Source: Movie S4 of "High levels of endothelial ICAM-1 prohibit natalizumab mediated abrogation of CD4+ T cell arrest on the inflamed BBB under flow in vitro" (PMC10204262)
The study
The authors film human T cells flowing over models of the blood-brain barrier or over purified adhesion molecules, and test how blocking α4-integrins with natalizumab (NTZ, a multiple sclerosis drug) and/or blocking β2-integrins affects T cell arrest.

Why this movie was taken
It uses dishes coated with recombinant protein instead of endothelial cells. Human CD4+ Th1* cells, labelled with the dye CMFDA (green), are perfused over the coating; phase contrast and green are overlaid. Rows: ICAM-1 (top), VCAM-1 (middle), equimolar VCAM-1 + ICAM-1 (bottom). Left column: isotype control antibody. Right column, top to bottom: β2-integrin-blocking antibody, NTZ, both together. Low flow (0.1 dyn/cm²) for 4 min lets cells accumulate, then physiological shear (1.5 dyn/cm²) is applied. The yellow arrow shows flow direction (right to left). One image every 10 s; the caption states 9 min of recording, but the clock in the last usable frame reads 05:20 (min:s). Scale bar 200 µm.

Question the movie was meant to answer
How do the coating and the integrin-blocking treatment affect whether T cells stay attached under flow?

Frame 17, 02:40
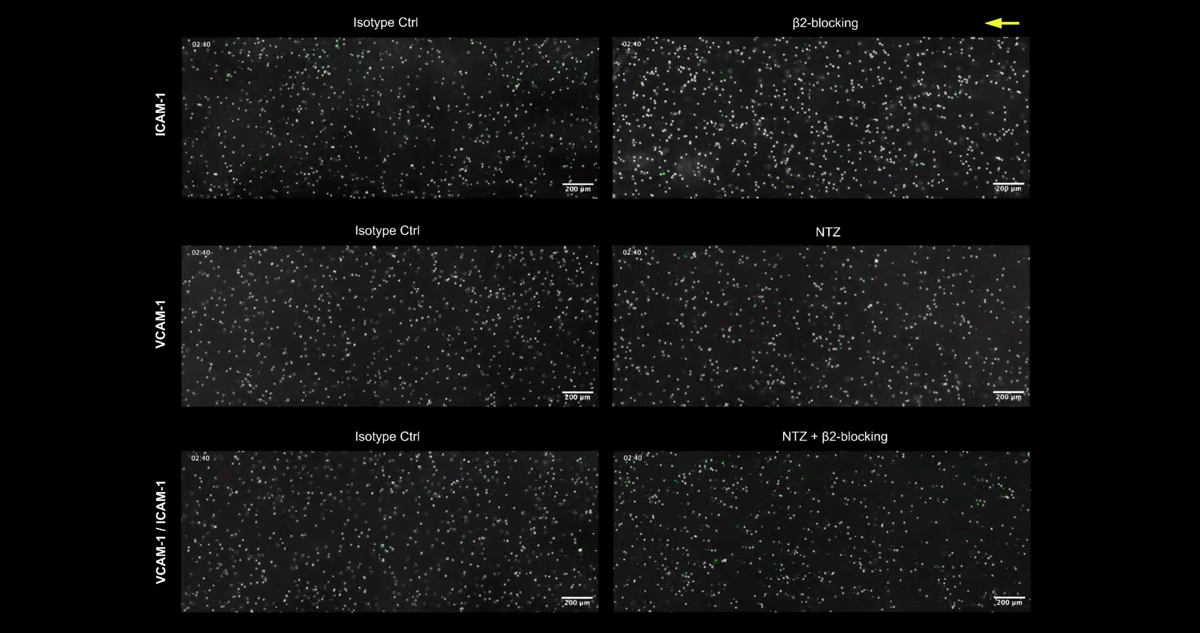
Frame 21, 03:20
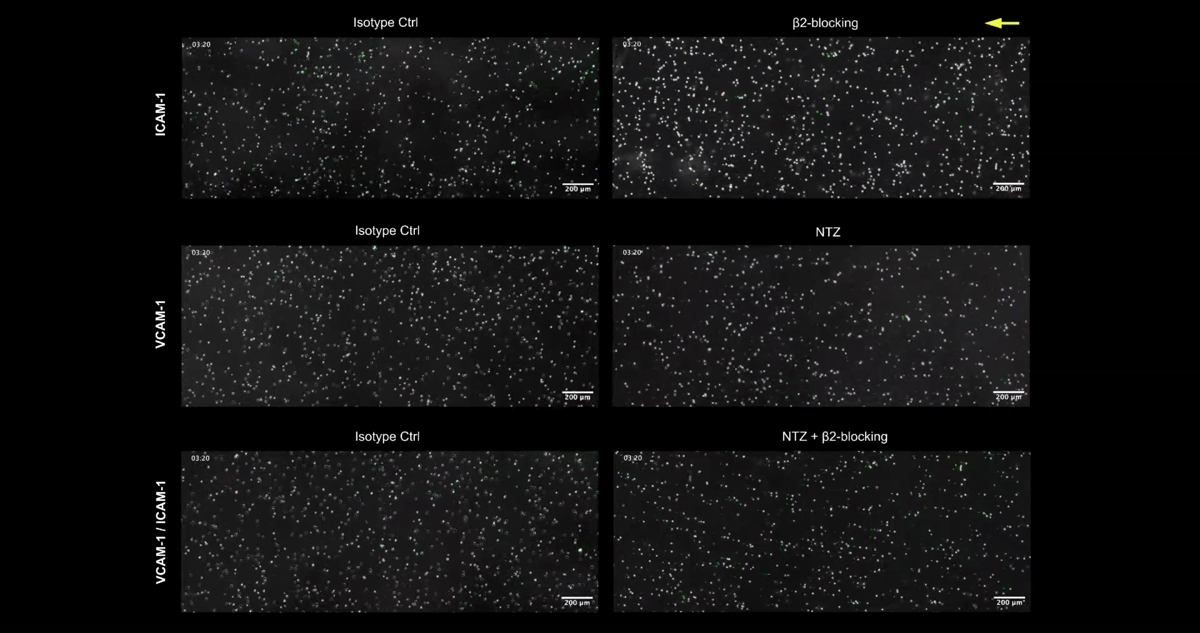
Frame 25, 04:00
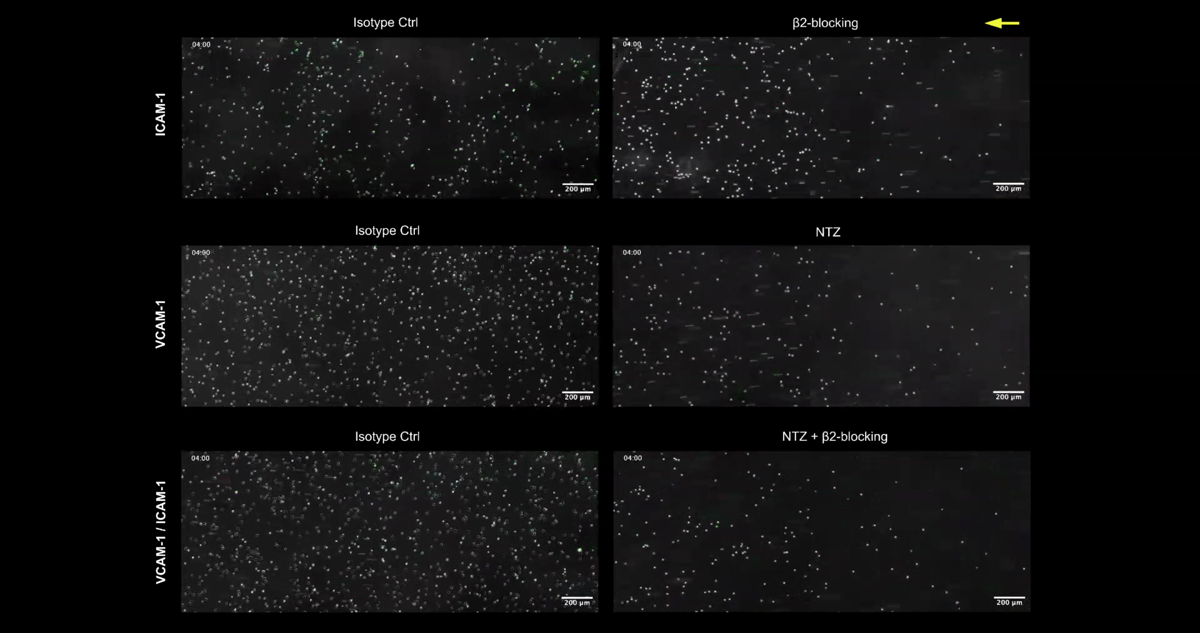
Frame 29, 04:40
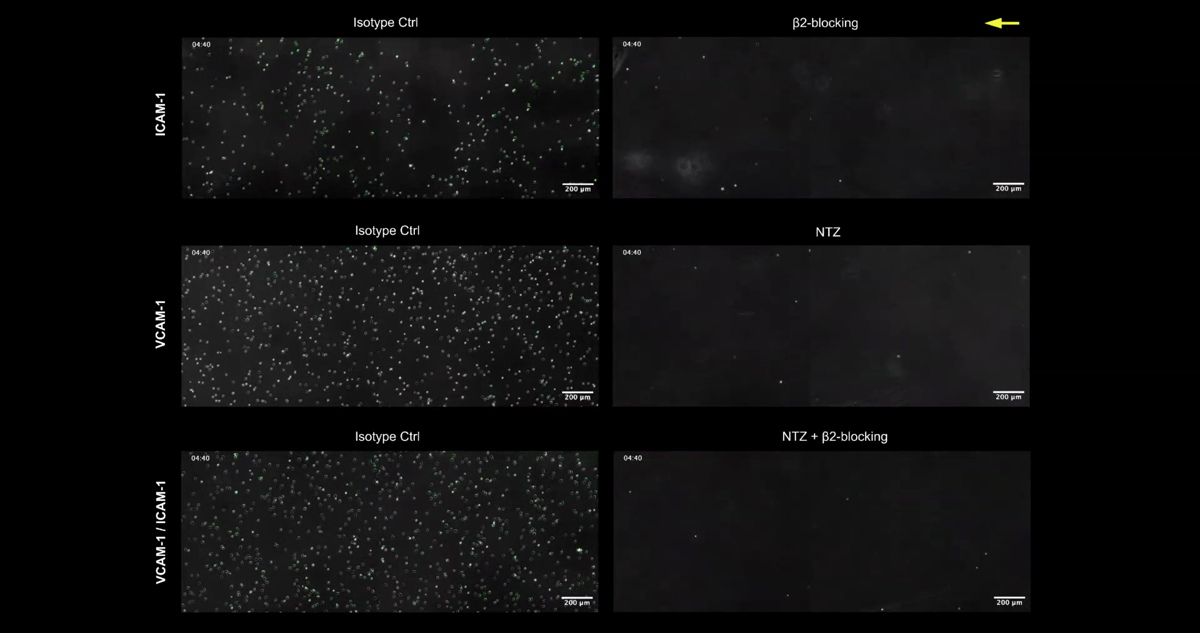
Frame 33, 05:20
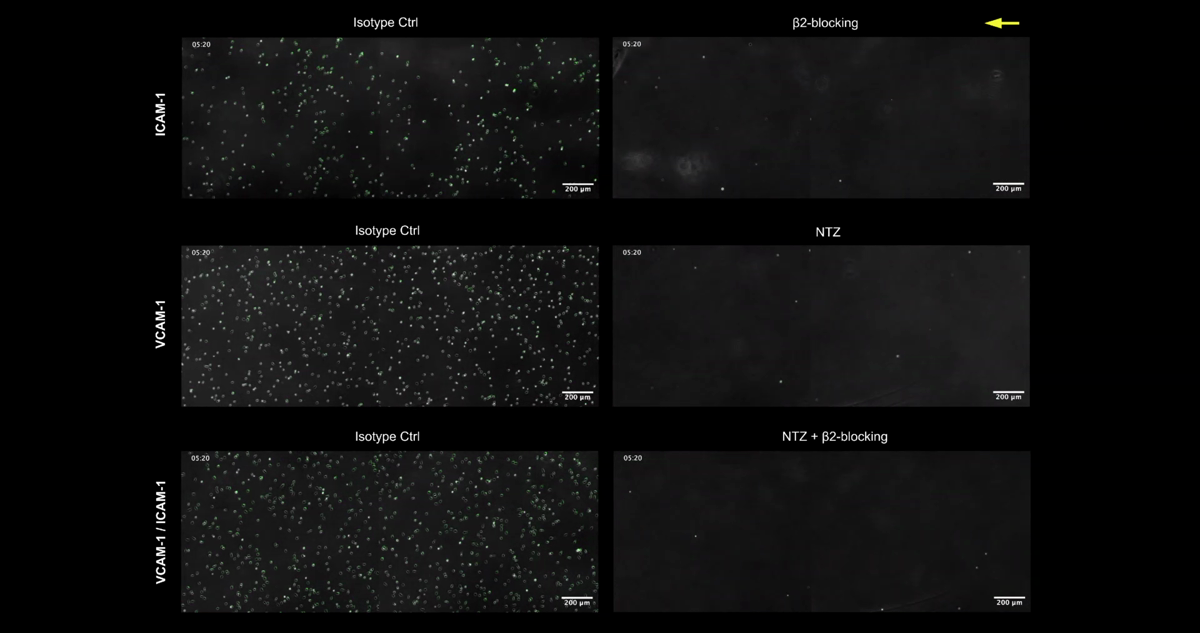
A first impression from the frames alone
Coating sets the direction of held-cell movement: upstream bias on ICAM-1, downstream bias on VCAM-1, near balance on the mixture. Earlier tracking from 04:10 to 08:50 found that cells moving over 10 µm went upstream about twice as often as downstream on ICAM-1 (81 and 37). On VCAM-1 the bias reversed (44 upstream, 145 downstream), and the mixture was nearly balanced. The present sheets reach only 05:20, where the shifts are too small to see a direction. A stage or stitching drift common to all fields cannot give opposite signs, and bodies in the blocked fields stay fixed. Upstream migration through LFA-1 and downstream migration through α4β1 are known for CD4+ T cells, so the direction itself is not new. What is less expected is that it appears in Th1* cells within minutes of arrest, and that two ligands together cancel the bias rather than LFA-1 dominating. Downstream movement on VCAM-1 may be passive slipping rather than crawling.

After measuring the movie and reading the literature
Coating sets T cell crawling direction: already plotted
T cells held under flow creep mostly against the stream on an ICAM-1 coating and with it on VCAM-1, and show no net direction on the mixture; all of this is real but is already plotted in the source paper.

The observation is right, within one field per coating. After the shear rise, T cells held on ICAM-1 creep mainly against the flow, those on VCAM-1 mainly with it, and those on the mixture in neither direction. Fresh tracking from 04:20 to 08:50 found 115 of 180 movers going upstream on ICAM-1, 205 of 291 going downstream on VCAM-1, and 138 of 268 going upstream on the mixture. Forward migration indices were +0.10, -0.16 and +0.01, with the crosswise index near zero. This survives changes of linking distance, time reversal and restriction to isolated cells.

The first reader's case against drift was not sufficient. Each panel is a separate dish, so separate drifts could have opposite signs. The proper control is inside each field. Cells that hardly move shifted by about half a micrometre or less, whereas an artificial drift of the size needed would have shifted them by 2.5 to 3.3 µm.

Pure slipping on VCAM-1 is unlikely, since almost a third of movers go upstream and sideways movement persists. Some slip is likely: large jumps were more often downstream, 35 against 13, although they account for only about a tenth of the net movement (my arithmetic). Slow slipping, dependence on flow and the integrins responsible are untested here.

The finding is already in the source paper. Figure 5E plots the same index on the same coatings in three experiments: about +0.09, -0.14 and +0.02. The tracks in Movie S5 agree on all three coatings, and the abstract and Results state the direction. The near balance on the mixture is visible there too, although the text groups the mixture with ICAM-1. The endothelial movies gave no consistent bias.

Both directions, and onset often within 30 s on ICAM-1, were known in human CD4+ T cells. On mixtures published reports differ: one found behaviour like ICAM-1 alone, another, as a review describes it, two opposed populations. LFA-1 dominance is therefore not the only expectation. The mixture here was less aligned with the flow axis than a blend would be in five of eight settings, which is too weak to decide.

One loose end remains in Figure 5E. Blocking β2 on the mixture leaves a slight upstream index instead of the downstream movement seen on VCAM-1 alone. That does not fit a simple rule in which α4 alone means downstream, and no movie provided here shows that condition.

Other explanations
1. Stage or stitching drift, 0.02. The first reader's control is weak: panels are separate dishes, so specks in blocked fields cannot exclude drift in control fields. The within-field control does: immobile cells moved -0.37 µm on VCAM-1, against -3.3 µm when a -6.3 µm drift is injected. A selection-free modal displacement was too imprecise to help (VCAM-1 interval -5.3 to +1.4 µm).
2. Passive slipping on VCAM-1. As the main cause 0.15. For: drag points that way; y spread is smaller than x (sd 11.8 vs 15.9 µm); large single-frame steps over 8 µm are 35 downstream against 13 upstream, 12 and 10 sideways, so some slip-like jumps occur. Against: the net excess of 22 such steps is roughly a tenth of the summed downstream displacement (my arithmetic); 86 of 291 movers go upstream; sideways movement persists between halves (rho 0.61). Slow slip cannot be excluded at 6.4 µm/px.
3. Tracker swaps in crowded fields, 0.02. Isolated cells give +0.10, -0.16, +0.01.
4. Mixture is two opposed populations (bistable, Hornung 2020 as described in the review) rather than weakened bias in each cell. Undecided. No blend tested fits the displacements (best KS p=0.008); alignment was below a blend in 5 of 8 settings with the interval excluding zero, 3 of 8 not.

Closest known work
Nearest: PMC10204262 (source, opened): same cells, coatings, index and result. Nothing of the observation is left as new.
PMC6527389 (opened passages): human CD4+ T cells after arrest go upstream on ICAM-1, often within 30 s, and downstream on VCAM-1. Differs: its ICAM-1+VCAM-1 mixture reaches the same index as ICAM-1 alone, more slowly; surfaces carried P-selectin and CXCL12, shear rate 100 per s.
PMC10651737 (review, opened passages): describes Dominguez 2015 (10% ICAM-1 enough for upstream), Steiner 2010, and Hornung 2020 (on mixtures two opposed populations set by LFA-1/VLA-4 levels). Those originals were not opened.
PMC8058417 (opened passages): human effector T cells, front-rear LFA-1/VLA-4 adhesion explains bistable orientation.
PMC5741619 (abstract only): marginal zone B cells, up flow on ICAM-1; adhere or go down on VCAM-1.

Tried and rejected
Stitch seam as in-field drift reference: no clean seam step in all panels. Blocked fields as drift control: 16 and 10 tracks, separate dishes; none in the third, which stopped the script after five panels. Modal displacement as drift estimate: too imprecise. First Movie S5 ink count was contaminated by labels and the arrow and was redone in a central window. Endothelial movies: few strong movers, no consistent sign. One script failed on a missing file, rerun as a check. Supplementary figure pictures could not be shown.

